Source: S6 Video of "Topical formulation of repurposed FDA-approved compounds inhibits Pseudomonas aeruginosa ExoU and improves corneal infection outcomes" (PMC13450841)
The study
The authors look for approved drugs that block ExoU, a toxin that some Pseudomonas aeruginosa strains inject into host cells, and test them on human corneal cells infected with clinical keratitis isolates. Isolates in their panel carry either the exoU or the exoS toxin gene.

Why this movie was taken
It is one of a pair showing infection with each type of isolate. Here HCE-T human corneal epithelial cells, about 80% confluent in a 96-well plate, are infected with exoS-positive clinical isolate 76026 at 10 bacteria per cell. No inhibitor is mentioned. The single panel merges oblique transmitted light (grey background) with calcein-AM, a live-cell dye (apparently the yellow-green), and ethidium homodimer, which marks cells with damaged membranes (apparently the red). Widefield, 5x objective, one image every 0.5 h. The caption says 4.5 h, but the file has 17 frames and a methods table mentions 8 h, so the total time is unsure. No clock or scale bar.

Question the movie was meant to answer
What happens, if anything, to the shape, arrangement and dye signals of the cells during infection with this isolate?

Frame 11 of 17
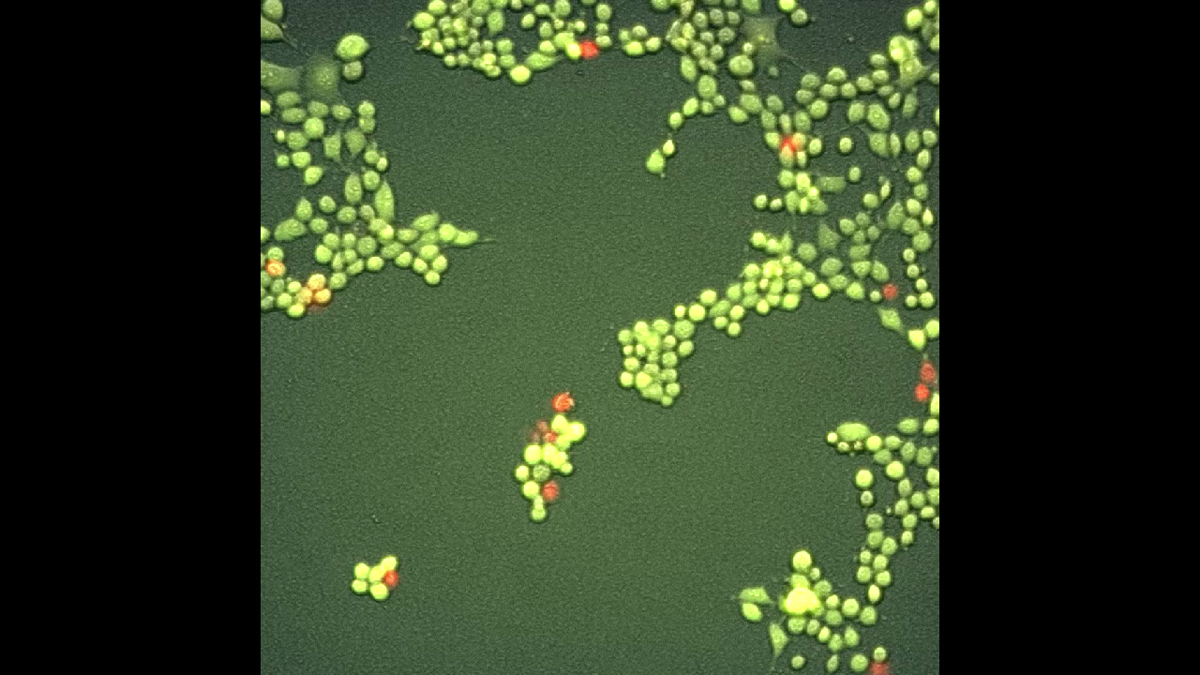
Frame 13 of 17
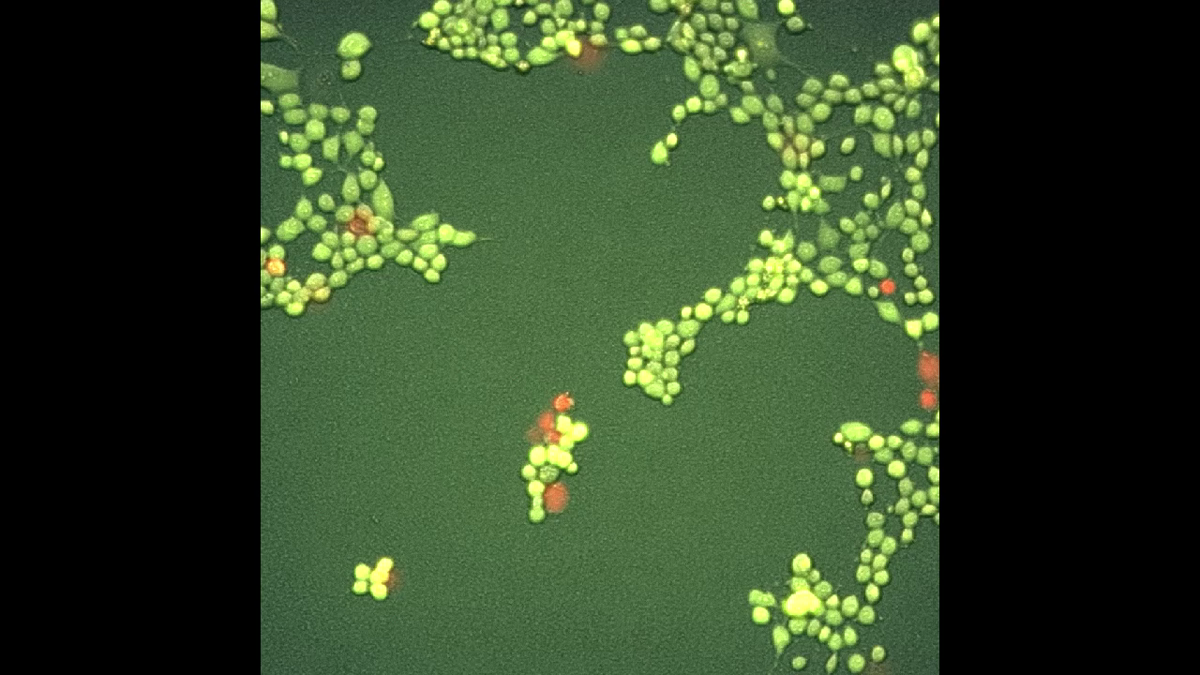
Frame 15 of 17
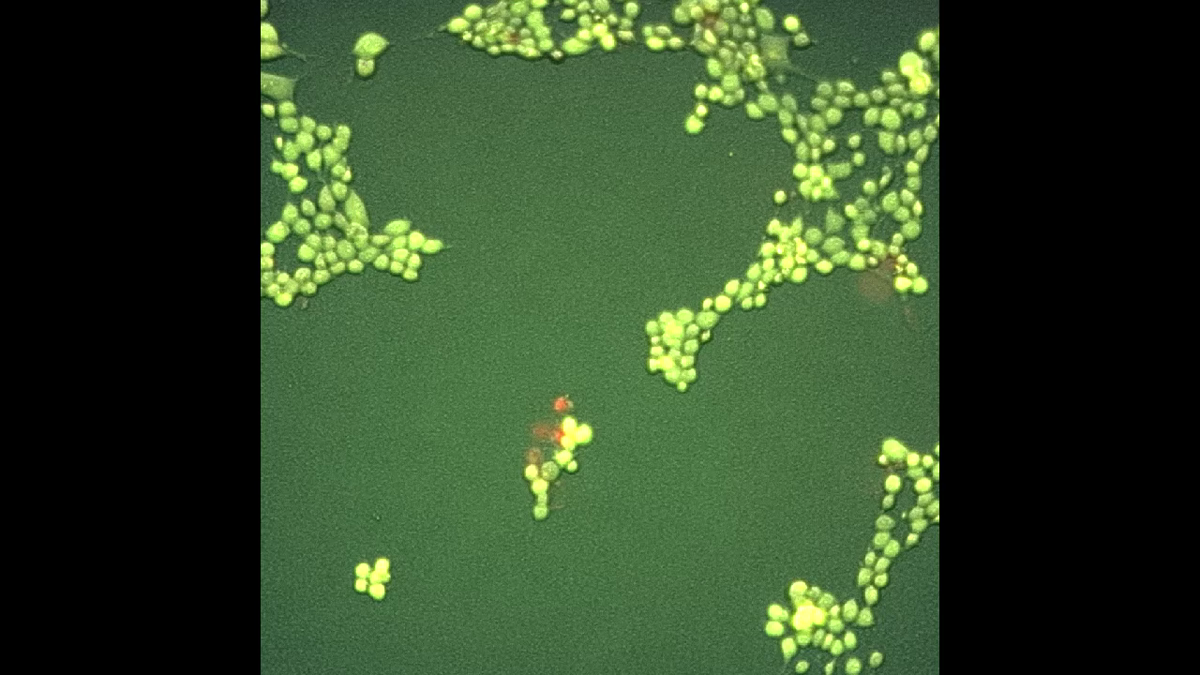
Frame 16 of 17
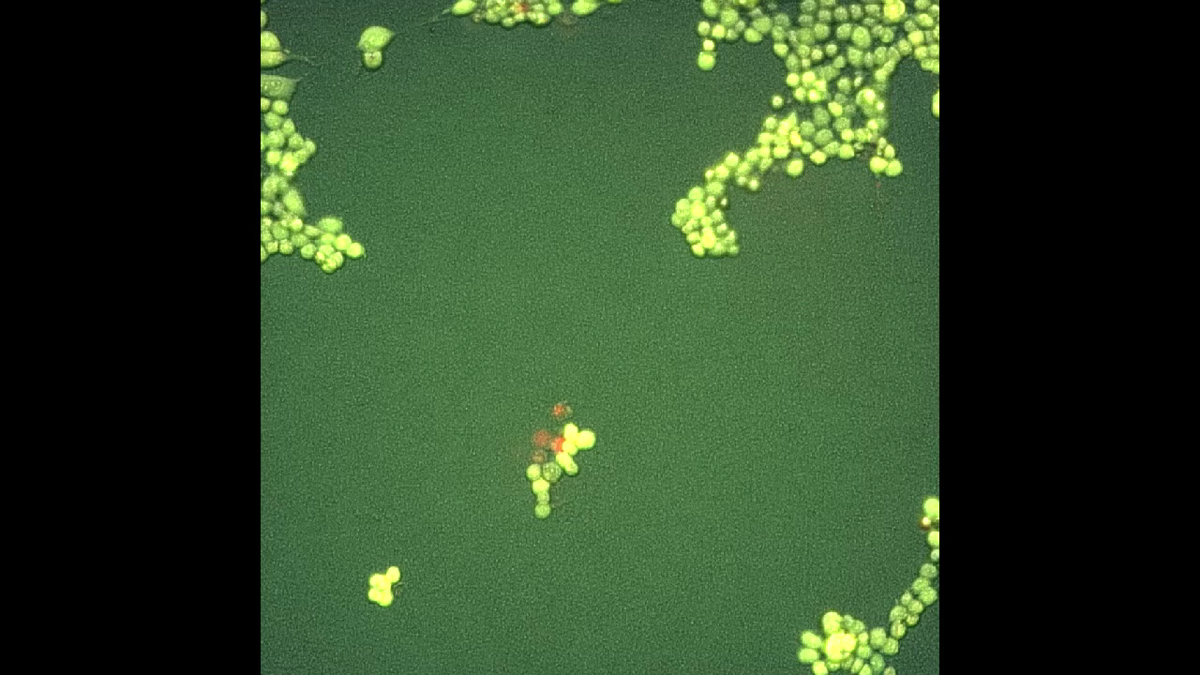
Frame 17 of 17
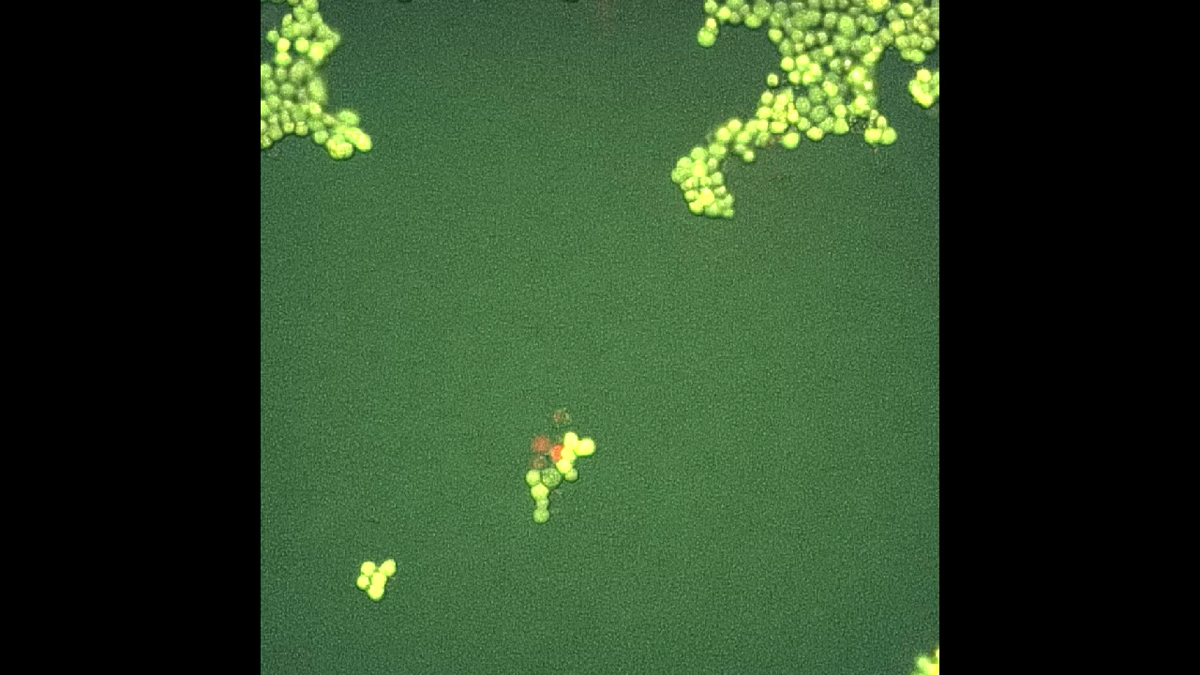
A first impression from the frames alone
Large living sheets peel abruptly as joined groups while small islands stay put. Seen: rounded cells hold position for hours, then connected calcein-positive groups retract from frame 15 and move up to about six cell diameters between frames 15 and 16, in diverging directions. The two small islands shift only slightly. Neighbour order is largely kept. Inference: substrate adhesion fails before cell-cell adhesion, and collective load, which grows with group size, may trigger a cascade of release. Small islands may generate or receive too little pull. Drag on loosened sheets remains possible. If it occurs in tissue, such shedding would remove live, possibly bacteria-carrying groups.

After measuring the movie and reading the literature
Rounded, infected cell sheets let go together, late
In one movie, hours after infected corneal cells had rounded up, the still dye-positive cells moved as joined groups and drew together away from the open area, as if their grip on the plastic failed before their grip on one another, but why they let go was not tested and group size is not shown to matter.

The tests that would settle the cause cannot be run here: no uninfected or second exoS movie, no mutants, no adhesion or force readout, and no islands of graded size. What follows rests on one field in one well.

Corneal epithelial cells infected with an exoS isolate round up by about frames 5-6 and stay as a gappy network for hours. The first reader saw large groups peel abruptly while two small islands stayed, and proposed that load growing with group size triggers release.

The joined movement is real. All 9 of 9 landmarks on large connected groups are moving by 14->15, in diverging directions and with neighbours largely kept, while debris on the floor stays within 1-2 px through frame 15. Five of six groups shrink in area at 14->15; the lower-right strand instead expands 8.1%. The onset is graded: patches moving at least 3 px rise from 28/123 to 46/119, 84/115 and 91/100 between 11->12 and 14->15. The largest jumps, about 73 px for the left tip, come at 15->16, where no floor debris remains as a marker, so drag may add to them. I infer that grip on the plastic fails while links between cells hold.

The size argument is not supported. There are only two islands, both already compact. The small one did stay under 3 px to frame 15, but then slid about 13 px, turned and came back. A two-cell unit left as well. An edge far from its anchor moves further at equal strain, so the contrast is partly geometry.

I first took movement of killed cells in the exoU well at 13->14 as evidence for a shared extracellular trigger. A further test weakens that. After removing a common shift, 81 of 138 patches there still move at least 3 px, against 4 of 184 one interval before; but the field also shifts about 3 px together, defocuses and its bodies swell, its flow is expansion, and the exoS well starts earlier. Proteases, injected toxins and a medium or plate disturbance all remain open.

The paper calls this movie 'rounding and retraction' and plots exoS wells only at 4.5 h, about frame 10, before the main peeling. The nearest opened work is toxin-driven endothelial retraction helped by LasB, in which E-cadherin of an epithelial line was spared; another study reports cleavage in Calu-3. What remains new is a late joined release in one exoS field: a new case of a known kind.

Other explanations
1. Collective load growing with group size triggers release (first reader), about 10%. For: 9 of 9 landmarks on large groups move; the small island stays under 3 px to frame 15. Against: N = 2 islands, both mid-field and already compacted; edge displacement grows with sheet length at equal strain; the small island later slid and a two-cell unit left. Confounded, so neither shown nor excluded.

2. Plate motion, convection or drag, about 20% as the main cause and likelier as a contributor. For: S5 shows a common shift and defocus at 13->14; debris in S6 vanishes at frame 16; the whole left lobe goes left, then up; the small island goes out and back. Against: S6 debris fixed to frame 15, onset spread over about four intervals, diverging directions.

3. Injected toxins alone (ExoS, or ExoT acting through Crk/integrin if carried), about 25% as sufficient cause of grip loss. For: established toxin actions and rounding first. Against: a gap of several hours between rounding (frames 4-6) and release. With the S5 evidence weakened this is not excluded.

4. Secreted proteases or other shared late factor, about 30%. For: red bodies swell and disperse in both wells late; strong red pixels fall at 13->14 in both, 4490 to 2038 and 32596 to 20513. Against: defocus in S5 also lowers those counts; nothing measured; LasB secretome needed more than 6 h in endothelium.

5. Stage, focus or splice artefact in S6: excluded to frame 15, unlikely after.

Items 1-4 concern the cause and overlap; they do not sum with the descriptive reading.

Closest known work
Nearest opened: PMC3953407 (passages). Injected T3SS toxins cause massive endothelial retraction; type 2 secretion (LasB) hastens it and opens junctions. Same: retraction during P. aeruginosa infection. Differs: endothelium, junctions opened through VE-cadherin; E-cadherin in A549 was not degraded. Left as new: a described late joined release of rounded, calcein-positive corneal cells in one exoS field.

PMC3777978 (opened): LasB detaches endothelial cells by matrix and receptor proteolysis, little within 6 h. Same: loss of grip; differs in cell type, time and lack of joined epithelial sheets.
PMC12770572 (opened): ExoT/ExoS 'cell retraction' every 15 min from total cell area in NCI-H292 over about 8 h. Same: time-lapse; differs: rounding, no joined release in the passages read.
PMC6145893 (opened): ExoS apoptosis, cites ExoT/Crk anoikis; single-cell death.
PMC13162270 (opened): LasB cleaves E-cadherin in Calu-3, in tension with PMC3953407.
PMC6398478 and PMC13274700 (abstracts only): contractile layers detach and contract without infection; same physics.

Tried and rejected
- Size threshold: N = 2 islands, confounded.
- Shared onset with dead S5 cells as proof of an extracellular trigger: weakened by common shift, defocus, expansion rather than contraction, and earlier S6 onset.
- Contraction scaling with distance inside the right mass: not clean, top band as fast as the tip.
- Stage drift in S6: rejected to frame 15 by debris.
- Blank-background phase correlation gave meaningless shifts (error about 0.999). A first debris template was misplaced.
- Template matching failed for most large groups at 15->16 (0.2-0.6); rotation search rescued left tip, arm, pair and islands only. Lower-right strand at 14->15 is weak (0.44). Whole-field patch matching has a floor of about 15% (19/128) and falls to n = 29 and 41 in the last intervals.
- Ten searches (within open text) found no report of joined epithelial peeling by exoS isolates; absence is limited to that.

